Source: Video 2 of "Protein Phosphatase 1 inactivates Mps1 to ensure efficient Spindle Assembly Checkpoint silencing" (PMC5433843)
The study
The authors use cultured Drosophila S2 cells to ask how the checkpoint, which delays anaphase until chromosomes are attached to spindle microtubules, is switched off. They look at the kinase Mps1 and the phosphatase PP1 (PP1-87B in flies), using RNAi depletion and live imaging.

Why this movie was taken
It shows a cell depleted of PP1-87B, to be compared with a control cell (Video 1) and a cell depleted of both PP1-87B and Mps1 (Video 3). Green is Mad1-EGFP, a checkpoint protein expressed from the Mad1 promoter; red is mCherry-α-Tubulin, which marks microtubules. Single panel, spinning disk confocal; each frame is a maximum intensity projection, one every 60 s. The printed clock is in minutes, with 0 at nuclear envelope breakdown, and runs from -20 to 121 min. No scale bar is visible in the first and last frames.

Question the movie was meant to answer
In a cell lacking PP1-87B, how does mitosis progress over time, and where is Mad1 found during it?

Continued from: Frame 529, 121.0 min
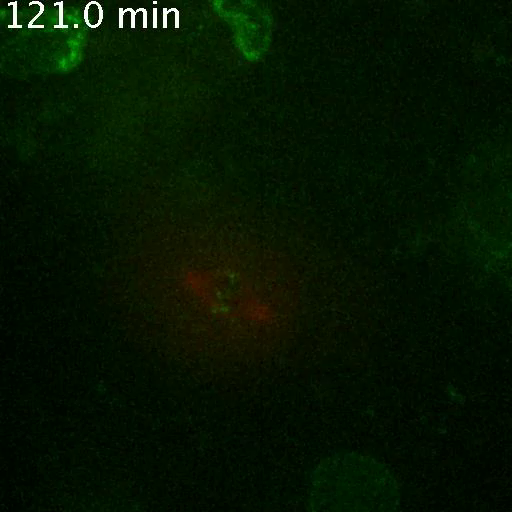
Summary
The spindle assembly checkpoint makes unattached kinetochores recruit Mad1, which with Mad2 drives production of an APC/C inhibitor and delays anaphase. Stable attachment normally strips Mad1 and lets phosphatases reverse the kinase signal. In this PP1-87B-depleted cell, Mad1 lined a closed nucleus from -20 min while two probable centrosomal asters moved over its surface. Tubulin entered the nuclear space between -5 and -3 min as the Mad1 rim faded, and diffuse nuclear Mad1 dimmed from -2 min. Mad1 first appeared on probable kinetochores at -1 to 0 min and formed chains of puncta by 3 to 4 min, while a bipolar spindle assembled by 8 min. Most puncta reached the equator by 12 to 17 min and the poleward stragglers were gone by about 24 min, yet Mad1 stayed. The equatorial group loosened and tightened as the spindle rotated. At 121 min Mad1 clusters still lay between the poles and sisters had not separated. Entry, recruitment and spindle assembly therefore proceeded, but mitosis stalled.

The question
Mitosis starts and builds a spindle, then arrests before anaphase for at least 121 min. Mad1 moves from the nuclear envelope and interior (-20 to -3 min) to kinetochores (from -1 to 0 min) and remains there, including at the equator at 17, 61 and 121 min. The control cell (Video 1) loses most kinetochore Mad1 between 14 and 20 min and starts anaphase at 37 to 38 min, so this is a true delay. The brightest puncta dim by about half from 17 to 121 min, but so does a neighbouring interphase nucleus, so no loss beyond bleaching is shown. The movie answers the descriptive question clearly for one cell, although the arrest's full length is unknown. The cause is answered partly: failed silencing fits, but tubulin cannot prove end-on attachment. Unstable attachment is weakened by work in fly oocytes, where PP1-87B is proposed to destabilise end-on attachments [PMC6581285]. Removing Mps1 as well (Video 3) gives little kinetochore Mad1 and spindle elongation by about 15 min, so the arrest needs Mps1; whether PP1-87B acts on Mps1 itself needs other evidence.

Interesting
The spindle shortens: projected pole spacing falls by roughly 30% between 17 and 61 min and stays short, recovering slightly after 115 min. The control spindle also shortens, by about a quarter between 8 and 33 min, so this is probably ordinary late prometaphase shortening and not a result of PP1-87B loss. Tilt could contribute; three-dimensional pole tracking in several cells of each kind would test it.

The spindle keeps rotating, about 75° between 64 and 76 min with later reversals, and its kinetochores turn with it. Shifting cortical dynein pulling could drive this. The rotation is clear but the mechanism is a guess; depleting dynein or Mud, or laser-cutting astral microtubules, would test it.

Mad1 leaves the envelope about three minutes before distinct kinetochore puncta appear, and tubulin enters the nucleus before the diffuse Mad1 leaves. Pore release may precede kinetochore competence, or early puncta may be too faint to see. In other cells Cyclin B1-Cdk1 helps release Mad1 from pores [PMC7265330]. I am fairly sure of the visible order but not its meaning; faster imaging with pore and kinetochore markers, with and without kinase inhibition, would test it.

